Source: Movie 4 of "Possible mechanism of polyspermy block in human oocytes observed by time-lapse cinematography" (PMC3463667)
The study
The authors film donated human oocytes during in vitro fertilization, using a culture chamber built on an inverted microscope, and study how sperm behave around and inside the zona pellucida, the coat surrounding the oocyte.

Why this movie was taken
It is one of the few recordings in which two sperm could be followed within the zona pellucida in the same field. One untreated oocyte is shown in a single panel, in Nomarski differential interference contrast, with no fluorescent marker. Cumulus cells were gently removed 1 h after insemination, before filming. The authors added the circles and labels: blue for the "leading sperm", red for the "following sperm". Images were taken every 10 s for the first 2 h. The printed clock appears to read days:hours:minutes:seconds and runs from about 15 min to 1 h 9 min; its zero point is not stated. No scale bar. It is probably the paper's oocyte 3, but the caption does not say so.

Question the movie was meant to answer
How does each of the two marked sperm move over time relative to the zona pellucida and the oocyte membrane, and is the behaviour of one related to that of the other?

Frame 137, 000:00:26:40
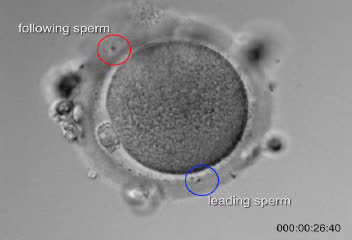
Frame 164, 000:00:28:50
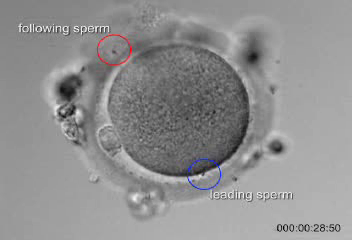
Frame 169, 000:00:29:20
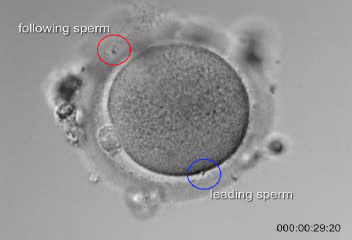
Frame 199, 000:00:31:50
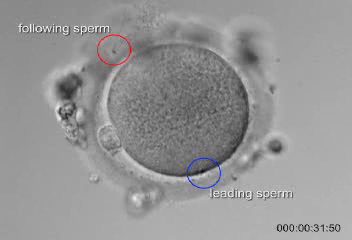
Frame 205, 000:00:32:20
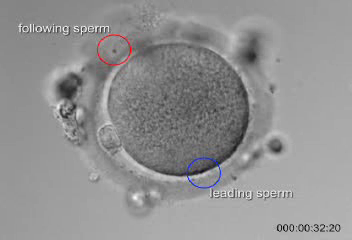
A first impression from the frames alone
The follower stops for good within about a minute or two of the leader reaching the oocyte surface. Seen: the follower penetrates at roughly 0.4 µm/min for about 10 minutes (over 4 µm in total), then gains nothing measurable for the next 40 minutes. The leader lies at the oolemma from about 28:20. Established: zona blocks are usually attributed to cortical granule and zinc release after fusion or activation. Inference: the stop looks too early and too distant for slow, fusion-dependent zona hardening alone. A fast diffusible signal, very prompt fusion, direct loss of follower motility, or chance all remain possible. A sperm already embedded in the matrix stopping would differ from a block on new zona binding.

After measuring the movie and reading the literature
Second sperm stops as first reaches egg
In this human egg, and in one of the two other eggs filmed, a second sperm boring into the egg coat stops within about one to two minutes of the first sperm touching the egg, which is what the source paper already reports; why it stops is untested.

The decisive test is missing: none of the movies follows a sperm in the zona of an egg that no other sperm reaches. Nor is there any marker of calcium, zinc, fusion or motility. What can be checked is the timing.

In this oocyte the leading head is still in the zona at 28:10 and at the egg surface by 28:20-28:30. The follower, on a distant sector, advances about 7 px (roughly 5.5 µm under an assumed egg size), then levels off. Depending on which landmarks and direction are used, the stop falls from 55 s before to 81 s after the leader's arrival. It then holds within about 0.4 px on zona-wide references to 69 min, though single-patch references wander up to 1.5 px. The field drifts by about 4 px and settles at a similar time, and static control objects shift by up to 1.5 px sideways, so drift limits the timing but does not explain the whole path. A focus or attitude change about 8 min later leaves movement in depth open.

The count is 2 of 3 oocytes. Oocyte 1 repeats the stop, 25-70 s after arrival against neighbouring static heads, but 115 s with global landmarks and later still in a poorly fitting radial model. Oocyte 2 is ambiguous: its in-plane path ends 0-80 s after arrival, but one radial measure ends more than 5 min before, and the head later slips back.

So the stop is seen and its cause is not. A link to the leader's arrival is my preferred reading, at about 55%, because two oocytes coincide. Coincidence, a mechanical change in the coat and unseen movement in depth remain. If there is a link, ordinary zona hardening looks slow: 5-8 min in the source's discussion, about 1 h in mouse, and zinc sparks beginning after a few minutes. But very early fusion, a fast signal and loss of motility cannot be separated here.

Nothing in the first reader's observation is new. The source paper states it in its abstract, shows this oocyte in Fig. 2 and Figs a-b, plots it in Fig. 3 and proposes a fast zona block in Fig. 4. What remains is a caution: the published 10 s precision is finer than the released movies support, and the claim that all three oocytes behave identically is not reproduced for oocyte 2. I found no independent repeat in human oocytes.

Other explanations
1. Coincidence or selection (about 25%). For: three cases; leading/following labels assigned afterwards; oocyte 2 radial fit of -320 to -430 s. Against: two of three oocytes coincide within about two minutes.
2. Shared mechanical or imaging change (about 13%). For: field drift settles near 1700 s in oocyte 3; static heads in oocyte 1 shift ~0.5-1 px after arrival. Against: follower paths exceed control shifts several-fold.
3. Movement continues in z, unseen (about 7%). For: contrast drops in oocyte 3 and repeated defocus in oocyte 2. Against: the oocyte 3 drop is ~500 s after the stop; oocyte 1 contrast is flat after it.
The next two are mechanisms inside the linked reading, untested: 4. cortical granule hardening, usually timed at minutes to an hour, too slow unless fusion was very early; 5. follower motility loss, contradicted only by the authors' statement that tails kept moving, which these 10 s, 352x240 frames cannot check.

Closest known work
Nearest: PMC3463667 (opened, read in full), the source: same oocyte, same observation, same proposal of a fast zona block. Left as new: only the re-measured timing spread.
PMC12894720 (opened, passages): mouse live imaging; slow penetration block, zona permeability lost over ~1 h; counts entry into the perivitelline space, not arrest of a tracked embedded sperm.
PMC1712232 (opened, passages): zonae of fertilised human oocytes penetrated less (19% vs 57%) though they still bind sperm; measured many hours later.
PMC7155028 (opened, passages): review; zinc sparks begin a few minutes after penetration, zinc can inhibit sperm motility, mouse zona block ~5 min; a slower candidate mechanism.

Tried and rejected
Repeated frames removed. Drift as whole cause rejected with landmarks and static controls. Oocyte 1 lag of 115 s with global landmarks shrinks to 25-70 s against neighbouring heads; both reported. First static-head control in oocyte 1 jumped onto the follower, reseeded. Two oocyte 3 control seeds lost lock. First oocyte 2 tracking used landmarks disagreeing by up to 10 px; re-run with two stable ones is still ambiguous.

